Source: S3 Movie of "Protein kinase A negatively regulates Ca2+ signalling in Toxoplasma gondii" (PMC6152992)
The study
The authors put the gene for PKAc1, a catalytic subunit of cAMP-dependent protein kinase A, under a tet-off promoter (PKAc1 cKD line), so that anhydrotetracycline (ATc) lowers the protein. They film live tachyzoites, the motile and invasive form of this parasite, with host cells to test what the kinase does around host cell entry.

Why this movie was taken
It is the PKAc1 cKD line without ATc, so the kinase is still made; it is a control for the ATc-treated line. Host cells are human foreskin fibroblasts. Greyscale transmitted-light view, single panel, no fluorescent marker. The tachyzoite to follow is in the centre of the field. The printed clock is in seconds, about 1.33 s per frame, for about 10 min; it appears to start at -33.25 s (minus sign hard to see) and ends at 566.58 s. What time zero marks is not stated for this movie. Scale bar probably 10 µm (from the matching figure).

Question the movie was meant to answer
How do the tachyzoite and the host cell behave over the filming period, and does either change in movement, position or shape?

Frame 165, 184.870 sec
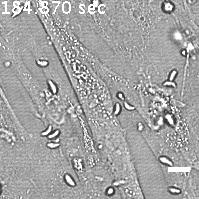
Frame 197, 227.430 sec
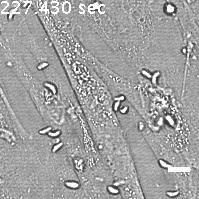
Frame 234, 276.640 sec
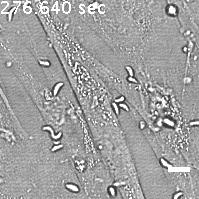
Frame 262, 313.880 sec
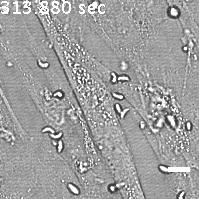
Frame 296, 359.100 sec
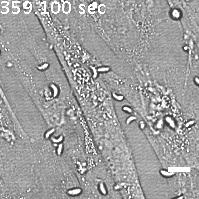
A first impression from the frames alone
A hinged tachyzoite pair crosses most of the field without separating or invading. Seen: two refractile parasites stay in contact for more than five minutes. They alternate between T-shaped (one pole on the partner's flank) and end-to-end contact, cross the infected fibroblast, meet and leave a resident parasite, and are still joined at the end. Contacts with the resident and the host broke, but this one did not. Established: tachyzoites secrete surface adhesins and glide individually, and sister parasites in a vacuole can stay linked at their posterior ends. Inference: the bond may be an adhesin contact of one pole on a partner's surface, or a leftover sister connection that works as a hinge. Flow in the same direction may supply part of the transport.

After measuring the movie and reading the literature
Parasite pairs stay stuck while drifting together
Two Toxoplasma parasites outside host cells stay joined for nearly ten minutes, mostly seen with one tip against the middle of the other's side, while slowly moving across the field in the direction of nearby floating debris; one joined pair was also followed in each of three other movies from the paper, two of them of the parent strain.

What cannot be tested comes first: these movies carry no pole marker, no clone labels and no still-medium control, so what holds the cells together and what moves them is inference.

Toxoplasma tachyzoites usually glide, attach and invade as individuals. The first reader saw two that did not separate. The pixels bear this out for one pair. Frame by frame, the cells are already joined when they enter at the right edge around frame 15 and still joined at frame 452, about 580 s later, with no clear background seen between them. A two-body fit keeps them at touching distance in 223 of 223 passing frames, and detects a true separation of two neighbours in the central trio. A brief gap of a pixel would escape it, and some 20 frames over the granular fibroblast are poorly resolved. At least three other contacts in the same movie broke.

The shape needs more care than the first reading gave it. When the bar cell is seen long, the joint lies mid-flank in 99% of 148 frames. The end-to-end look occurs mostly when the bar is short, sometimes an end-on dot. One joint seen from changing angles is the simplest account. But end contact dominates frames 216-270 and 379-400, and my fit cut dropped frames 395-405, which also read end contact. A real swing, or a tip-to-tip joint in a tilted pair, remains possible.

The pair moves left at about 0.12 um/s. The four fast tracks, out-of-focus floaters, also go left; slower tracks, mostly tethered parasites, are mixed. Flow is probably the main transport, though the uneven motion leaves room for active pushing.

Pairs are not confined to this line. One pair each in S1 and S2 (parental) and S4 (treated knockdown) was followed for 226, 339 and 90 s without parting; none was followed in S5. The S1 and S2 joints are pole-to-pole, as expected of sisters still tethered at their basal ends, a link known inside the vacuole (PMC5477499). The T-like joints in S3 and S4 fit that less well. Four chosen pairs allow no rate and no strain comparison.

Fig 3B and the text follow the invading parasite and do not mention pairs; S1 Text notes clumps as a counting problem. S4 Fig was not opened. No paper timing free pairs turned up, in abstract-level searches only. I score this as a real but modest case of incomplete separation or clumping.

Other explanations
1. Sisters still tethered basal-to-basal, with the T look due to tilt and swing: about 0.35 for this pair. For: tachyzoites share a basal connection in the vacuole; 2 of 2 parental pairs (S1, S2) hinge pole to pole; the end-contact frames above. Against: mid-flank contact in 99% of 148 long-bar frames.
2. Unseen strand or debris holding both: about 0.1. None resolved, but it would be below resolution.
3. Gliding as the main transport: about 0.2. For: uneven motion. Against: slow, and downstream of the 4 fast floaters.
4. Effect of the cKD line or of ATc on pairing: below 0.05 as a requirement, because pairs occur in the parental strain with and without ATc (1 each). T versus pole-to-pole by strain (2 against 2) is too few to test.
5. Overlap of independent cells, or a splice: below 0.03, given about 580 s of joint motion.

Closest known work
Nearest, opened in passages: PMC5477499: tachyzoites in one vacuole are connected at basal poles through the residual body; the authors say individualisation and sealing at egress appear a prerequisite for spreading. Same: a durable parasite-parasite link. Left as new: a free pair timed at about 580 s, with contact mostly at mid-flank.
PMC6785269 (opened in passages): parasites lacking CAP stay connected within the vacuole through a decentralised residual body. Differs in the same way.
Not opened, listing only: PMC6147133 (premature scission from residual bodies), PMC9613666 and PMC9181098 (basal complex).
Five searches found no paper timing free pairs; they match titles and abstracts only, so this is weak evidence of absence.

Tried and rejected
Bright-pixel thresholding did not segment whole bodies. A first two-body tracker lost the pair after about frame 161 and was discarded. The constrained re-fit was seeded by hand in blocks, restrained to my hand-marked path, and used with a fit cut; the cut also removed some end-contact frames. Variance against lag does not separate diffusion from intermittent motion. A true switch between T and end-to-end contact is judged less likely than projection, but is not ruled out.

